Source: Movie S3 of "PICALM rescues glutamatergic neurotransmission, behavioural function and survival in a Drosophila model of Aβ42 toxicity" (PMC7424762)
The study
The authors express human Aβ42, the fly gene lap, or both in Drosophila neurons, and examine survival, behaviour and glutamate signalling.

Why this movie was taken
It belongs to a set of live recordings of intact second-instar (L2) larvae, immobilised by gentle squeezing under a cover glass in halocarbon oil. The file has no descriptive caption; by its number and the text it should be the larva overexpressing lap alone, without Aβ42 (UAS-lap/+; D42-Gal4/UAS-iGluSnFR). The motor neuron driver D42-Gal4 expresses iGluSnFR, a fluorescent sensor of extracellular glutamate (green, brighter when glutamate rises). One panel, a single confocal plane of the ventral nerve cord; glutamate signals were measured in its neuropil. Images were collected at 0.92 frame/s; no clock or scale bar is visible in the frames supplied. Images were motion-corrected for analysis, but it is unclear whether this file was, so the tissue may shift.

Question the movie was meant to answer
In a larva overexpressing lap, does the glutamate signal change over time, and if so where, how often and how strongly?

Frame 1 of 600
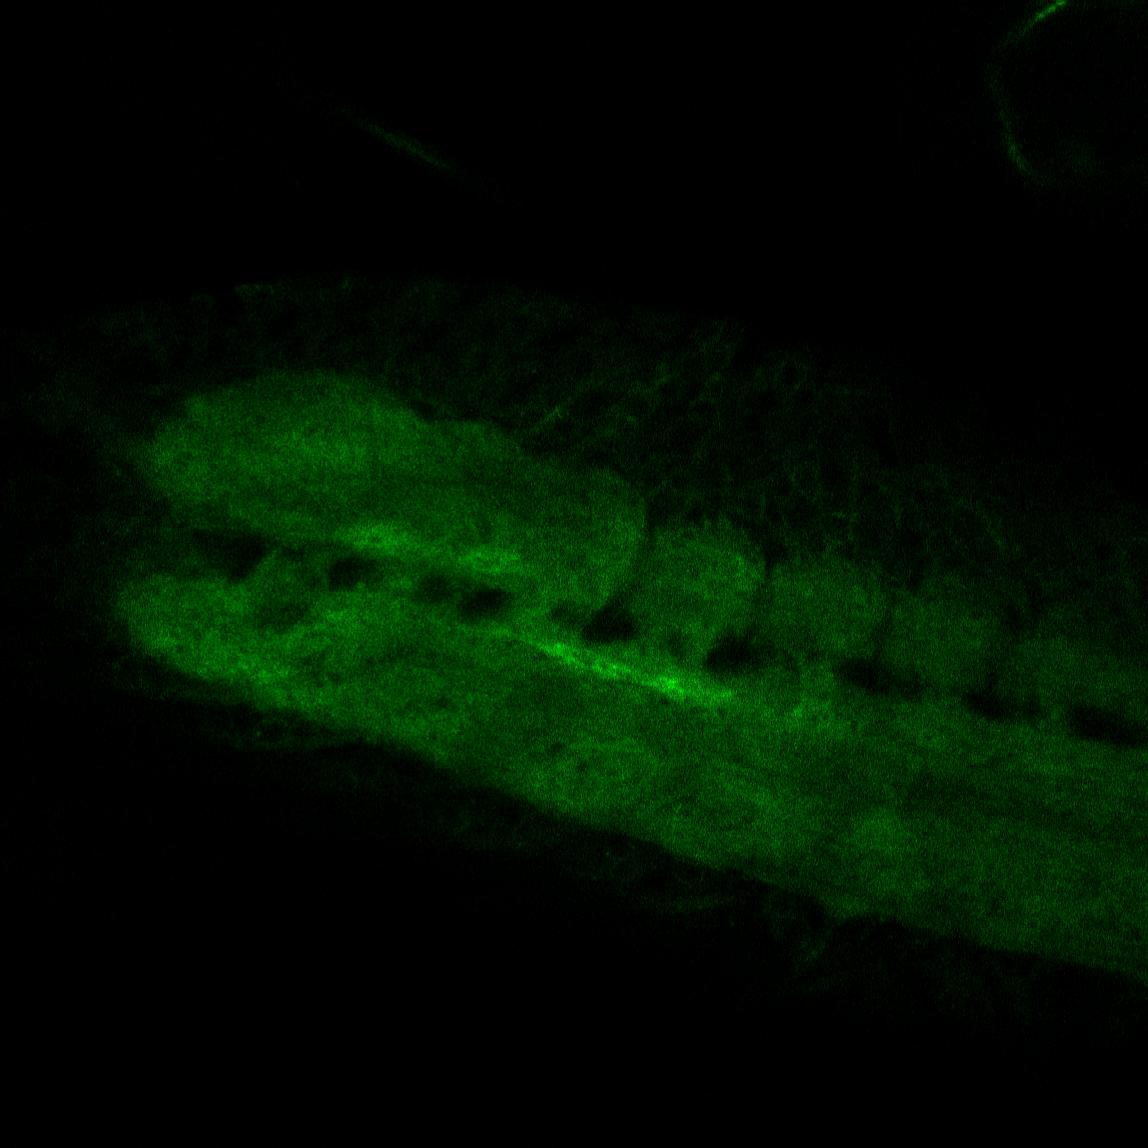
The ventral nerve cord is the larva's motor centre, and here it lies in an intact, immobilised animal. Its synapses are packed into a neuropil on each side of the midline, wrapped by a cortex of cell bodies. Motor neuron dendrites in the neuropil receive input from interneurons, some of them glutamatergic. In other work, glutamate released here is often inhibitory, acting through glutamate-gated chloride channels, and glia clear it with the transporter EAAT1. During crawling, activity passes from segment to segment.

D42 neurons display iGluSnFR on their surface, so it reports glutamate just outside their membranes. Lap, the PICALM/AP180 adaptor, helps clathrin retrieve vesicle membrane and proteins after release, so excess lap could alter glutamate output. At about one frame per second, the movie can follow slow surges or waves, but not single release events.

For now the neuropil carries a moderate, fairly even signal in both halves up to the cord's rounded end, probably the posterior tip. The cortex shows only faint cell outlines, and unlabelled gaps, probably glia or tracheal channels, repeat along the midline between commissures. Brighter strips flank these gaps; they could be dense sensor-bearing neurites or locally higher glutamate. Only change over time can separate the two.

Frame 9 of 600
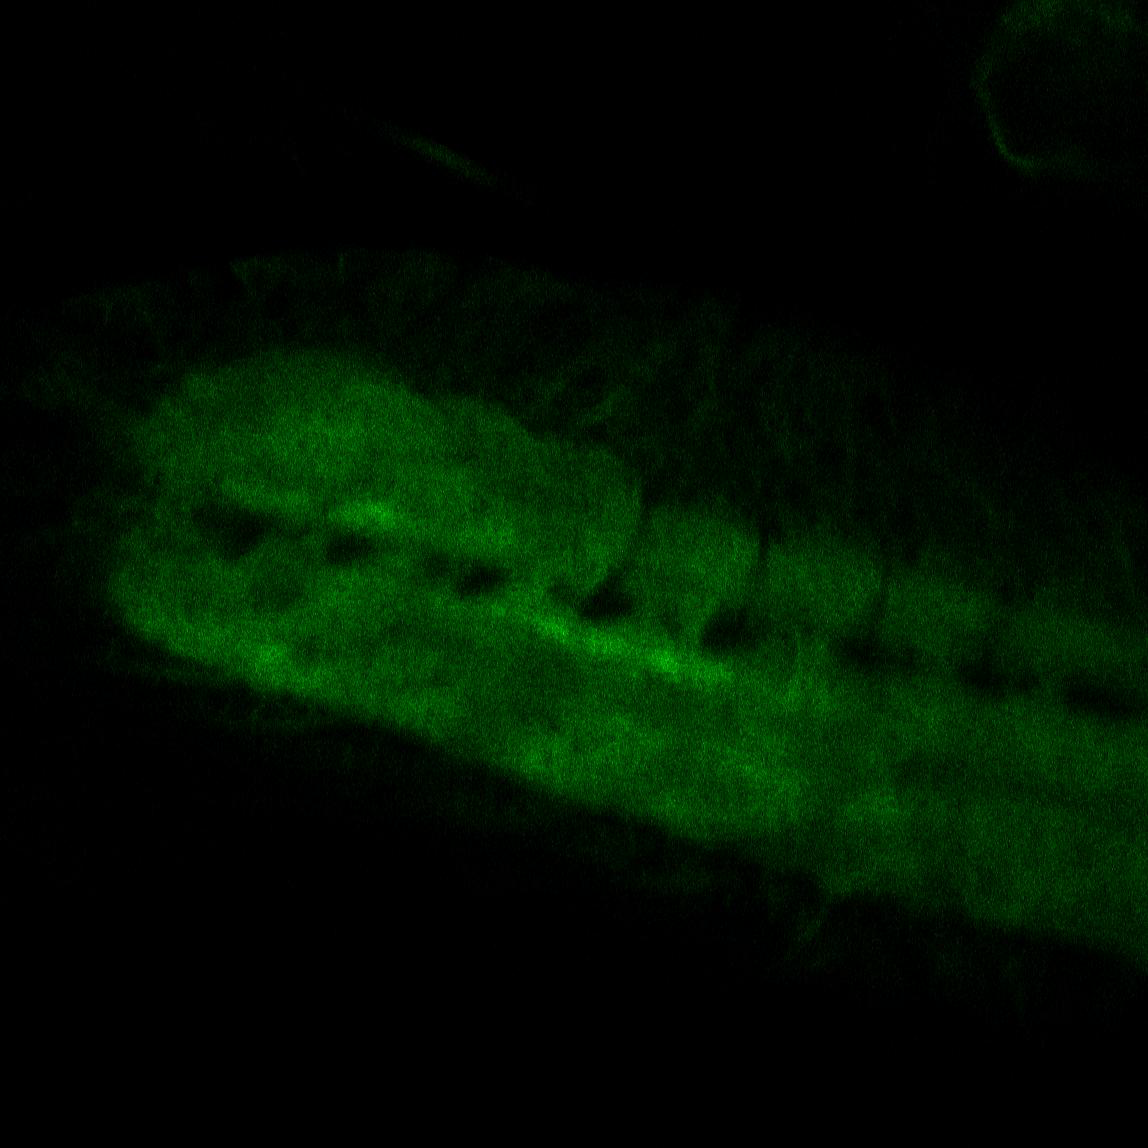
The larva moves before any clear glutamate event appears. For the first six or so seconds the neuropil signal holds steady, with no surge and no wave passing between segments. In the last two or three seconds the cord slides and tilts slightly. The midline gaps and the neuropil edge shift together, while a labelled strand outside the cord moves differently and the cortical outlines blur. The animal is probably straining against the cover glass, with body-wall muscles or gut displacing the cord.

The strips beside the midline stay attached to the same segments and then soften, and another strip appears beside the gap nearest the cord's tip. Because this coincides with the tilt, the plane is probably cutting different neurites, and neither change can be read as glutamate falling or rising. The strips' earlier constancy favours dense sensor-bearing neurites, although steady local glutamate would look the same. Any motor activity behind the movement has left no distinct glutamate signal here so far.

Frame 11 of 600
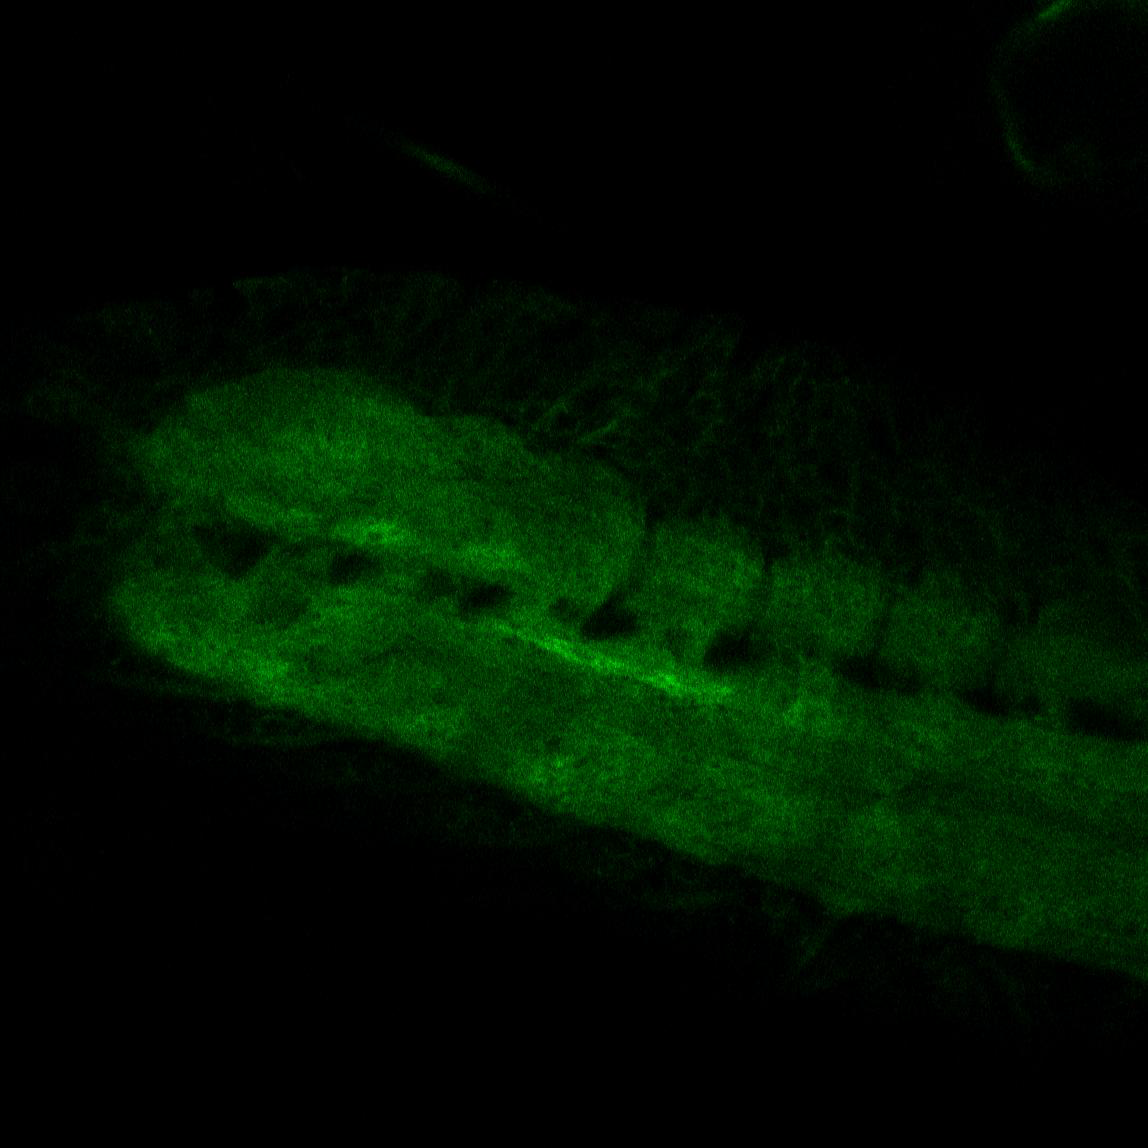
The cord is still being pushed sideways, and no glutamate surge accompanies the movement. Over these two seconds the midline gaps and one neuropil edge shift by about the same amount, while the opposite edge and the strand outside the cord move less. The tissue is therefore probably tilting or being squeezed as well as sliding, most likely because the larva's muscles or gut press on it.

The strips beside the midline, which had softened, sharpen again, and the longest now resolves into a thin, continuous fibre running along several segments. Cortical outlines and neuropil texture sharpen with it, which points to the tissue slowing or settling into a different plane. A fibre of this shape, staying with the same segments, strengthens the case for a bundle of sensor-bearing neurites over a pool of glutamate, and makes the earlier softening unlikely to have been a fall in glutamate. The rest of the neuropil stays near its previous level, with no wave between segments.

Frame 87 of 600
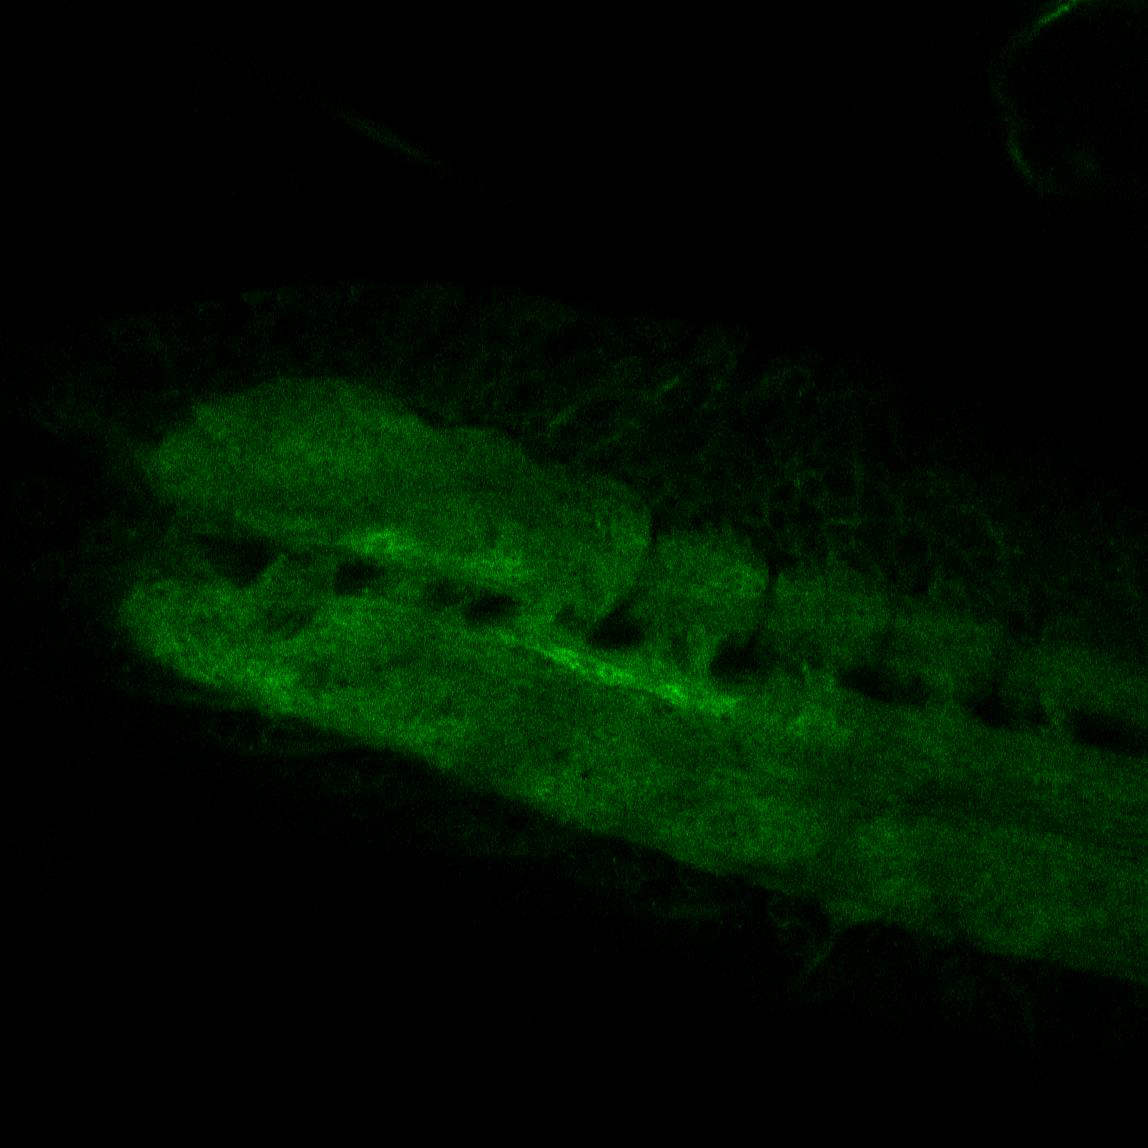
A wave of glutamate release runs forward along the cord about 45 to 55 seconds into this interval, the first clear event in this larva. The lateral neuropil near the posterior tip brightens first, then each more anterior segment in turn, in both halves, as far as the front of the field. The strongest patches rise about 30 to 50% above their local level, each for a few seconds, and the front takes roughly 2 seconds per segment. Fictive forward waves in isolated nerve cords have a similar delay, about 1.6 seconds per segment (PMC4637366). Successive segmental interneurons are probably releasing glutamate onto motor dendrites, and one known glutamatergic class fires just after the motor neurons of its own segment (PMC4559423).

About 18 seconds after the wave has passed, the posterior lateral neuropil brightens again in both halves, by about 25% and 15%, for roughly 4 seconds. This time nothing follows in more anterior segments. The cord shifts only slightly during both events, and the cortex does not brighten with them, so movement is a poor explanation.

Between events both halves return to a steady level, which fits glial uptake. The midline fibre and opposite patches persist throughout, as expected of sensor-rich neurites.

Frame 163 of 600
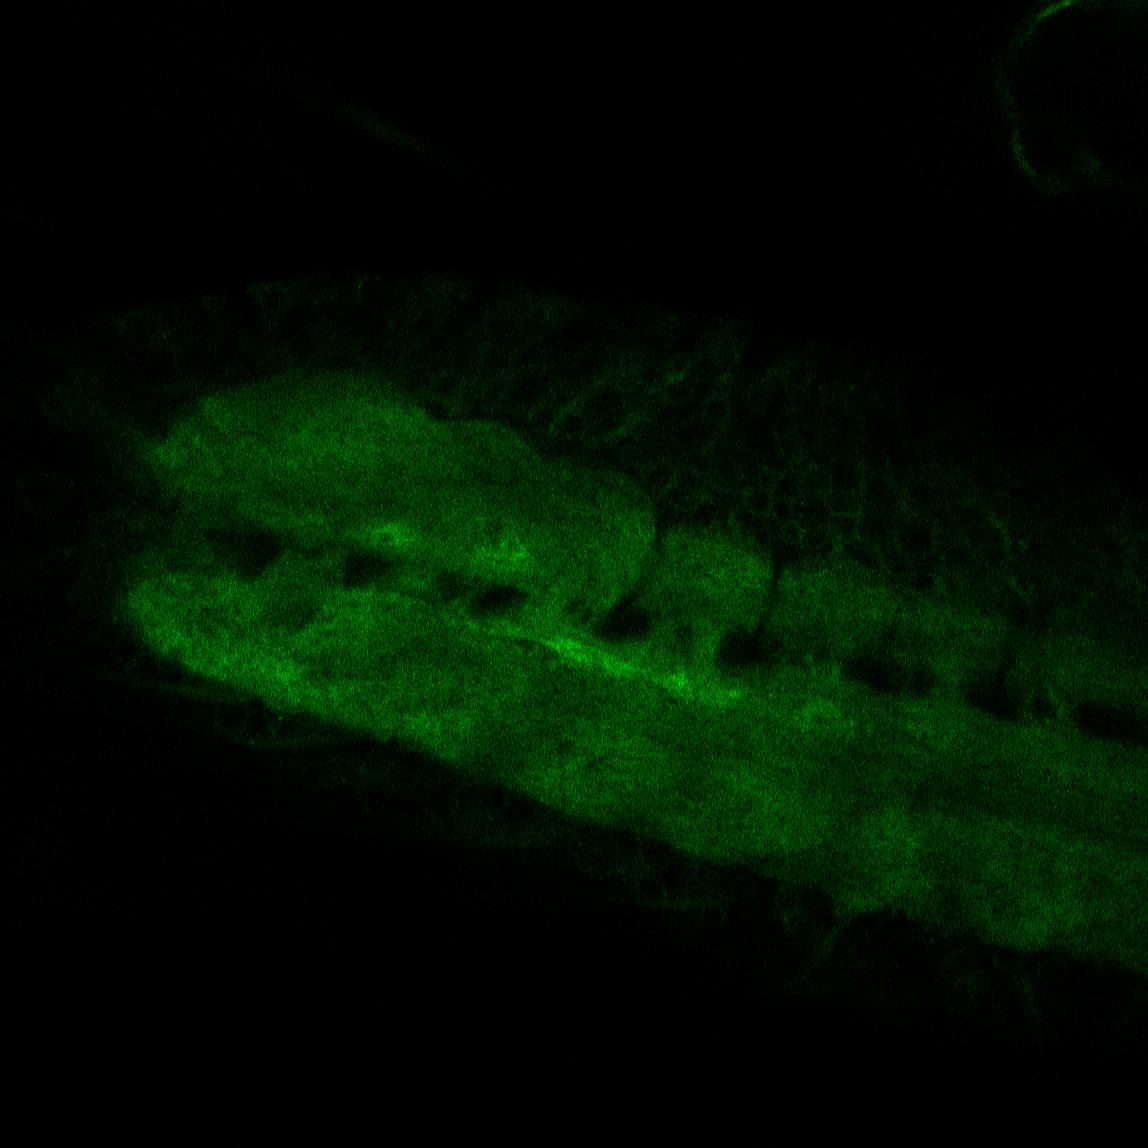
Glutamate surges three times around the D42 neurons in this interval, and the first surge travels forward. About 16 seconds in, the posterior lateral neuropil brightens in both halves; over the next 14 seconds brightening passes from segment to segment to the front of the field. The strongest patches rise by about 40 to 55%. The order and speed match the previous forward wave, so segmental interneurons are probably recruited in the same crawling-like sequence, and glia probably clear the glutamate behind the front.

Two further bouts follow, about 46 and 70 seconds into the interval. In each the posterior lateral neuropil rises by about 30% in one half and 17% in the other, for about 5 seconds, and fades without reaching the middle segments. In isolated nerve cords the posterior segments also activate together at the start of a forward wave, and in about a quarter of cases no wave follows (PMC4637366). These bouts may be such aborted starts, although that study imaged motor neuron calcium.

The cord moves mainly as the wave reaches the front and shortly afterwards, while the cortex keeps its level through the bouts, so a change of plane does not explain them. Whether excess lap shapes any of this cannot be told here.

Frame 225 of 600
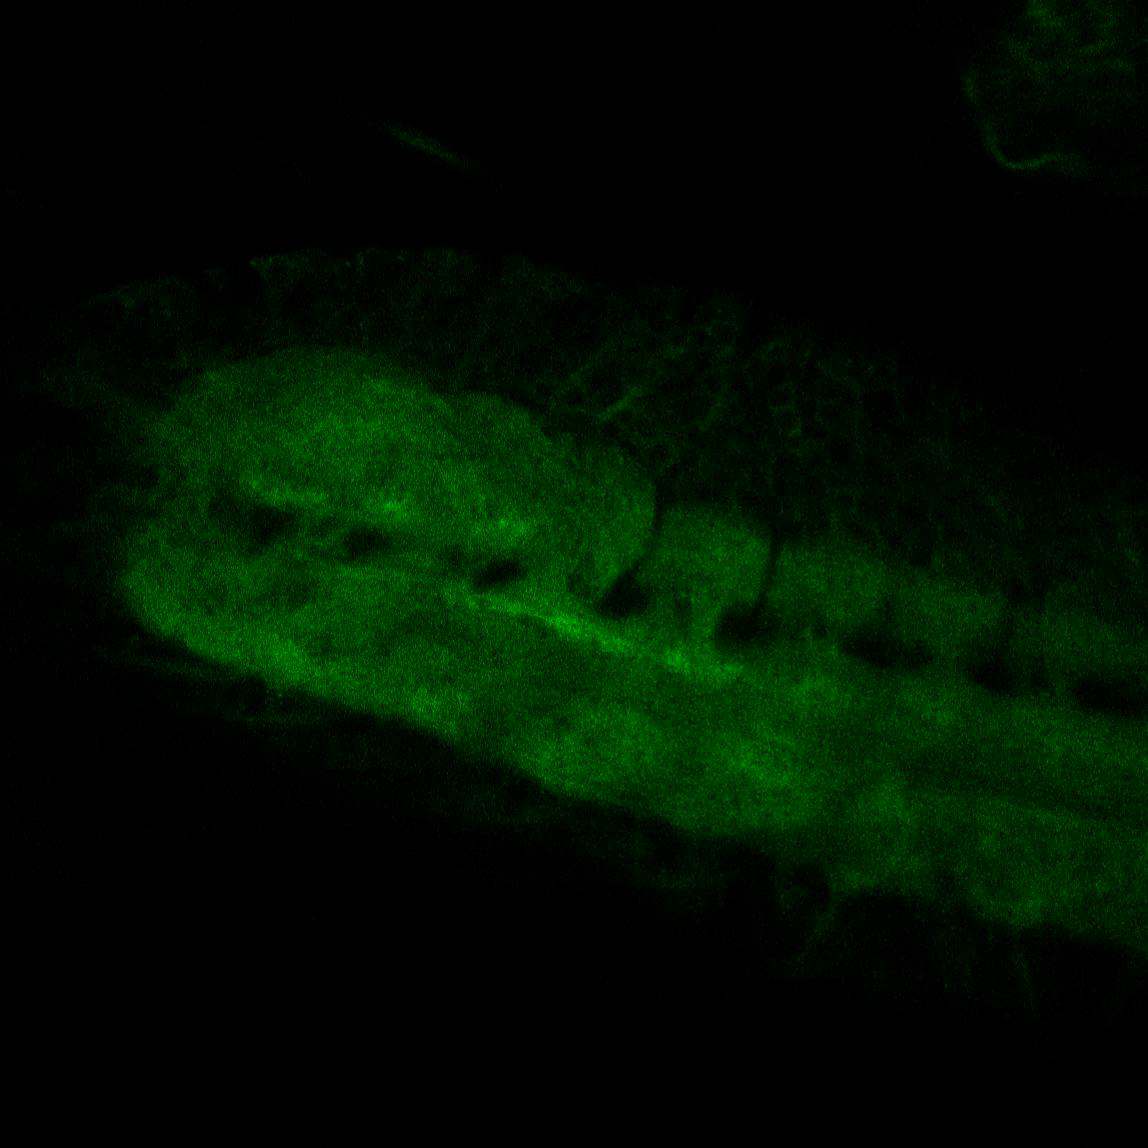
Glutamate release comes as a posterior bout, a full forward wave and another posterior bout in this minute. About 10 s in, the lateral neuropil near the tip brightens in both halves and falls back within about 4 s. About 6 s after that peak it brightens again, and this second rise travels: lateral patches in successive segments rise by about 15 to 50% on both sides, reaching the front of the field about 13 s later. The earlier bout is therefore a separate event, perhaps a failed start of the same program.

This order fits a fictive forward-crawling wave, with segmental interneurons releasing glutamate onto motor dendrites and glia probably clearing it behind the front. Near 48 s into the interval the posterior neuropil brightens once more, by about 25% and 15%, and no wave follows.

The cord is displaced briefly as the wave starts, as its front nears the anterior end and at the last bout, so muscle activity may accompany these events. The movement is shared by all segments, however, and cannot make brightening pass along them.

By the end the cord is displaced and tilted again, and the strip beside the gap nearest the tip reappears. Its return with the tilt supports neurites entering the plane. No effect of lap can be judged without a control.

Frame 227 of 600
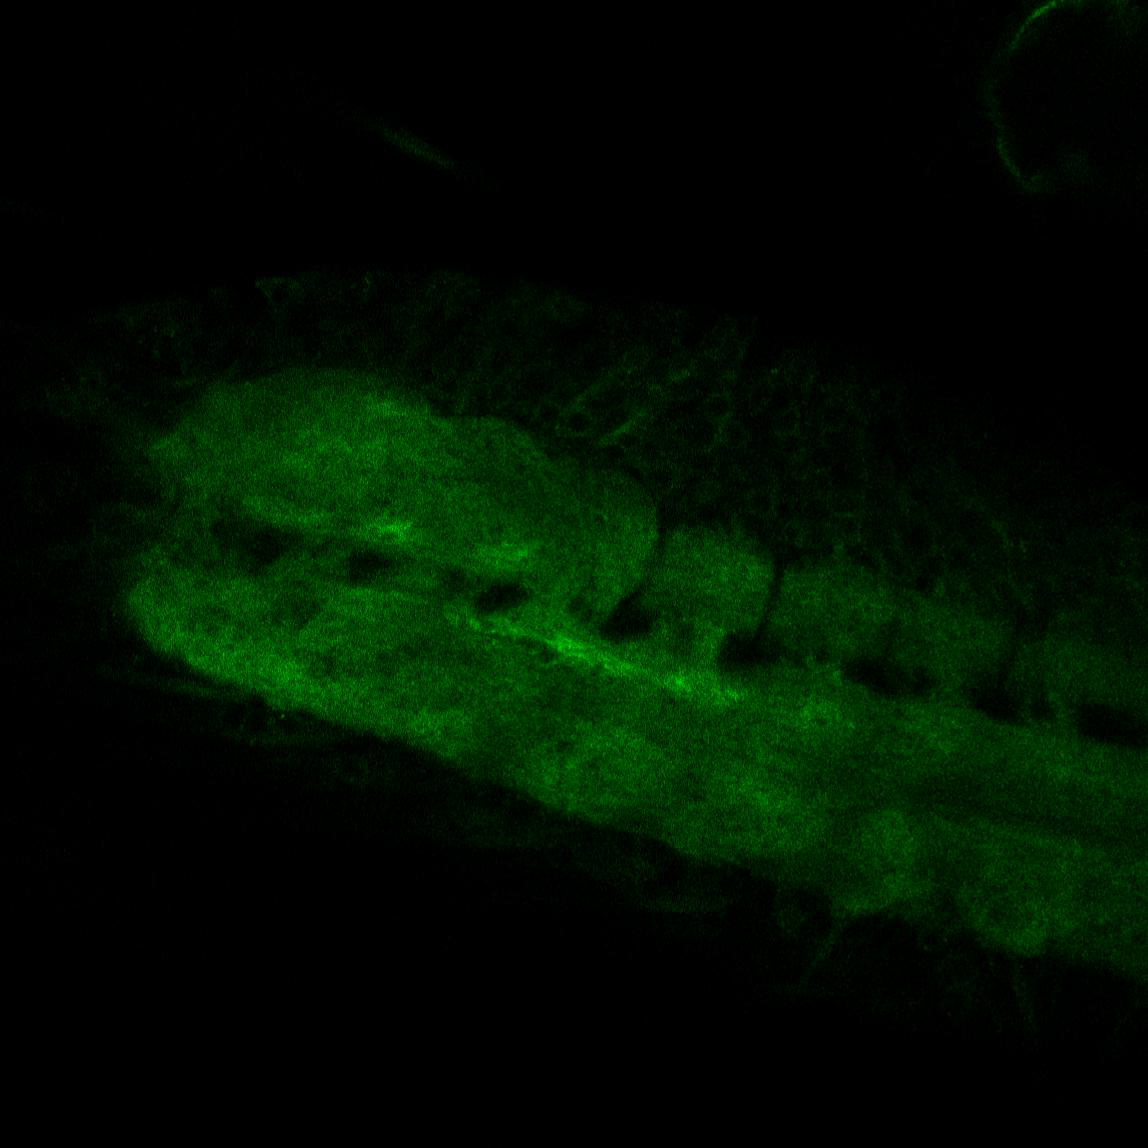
The larva is still moving its cord, and no glutamate surge accompanies the movement. Over these two seconds the midline gaps and both neuropil edges slide the same way, rather less at the posterior tip than further forward, so the cord probably pivots as it slides. The strand outside barely follows, and a neighbouring labelled tissue changes from a textured patch to a thin outline. Body-wall muscle or gut is probably moving several tissues through the imaging plane.

The strip beside the gap nearest the tip, which had just reappeared, already fades and softens, while the midline fibre and the next two patches persist. Cortical cell outlines sharpen over the same moments. This supports the reading that neurites enter and leave the plane. Small patches along the lateral neuropil near the tip look slightly crisper, but they change with the tissue and cannot be counted as release. The earlier forward sequence therefore gains no repeat here.

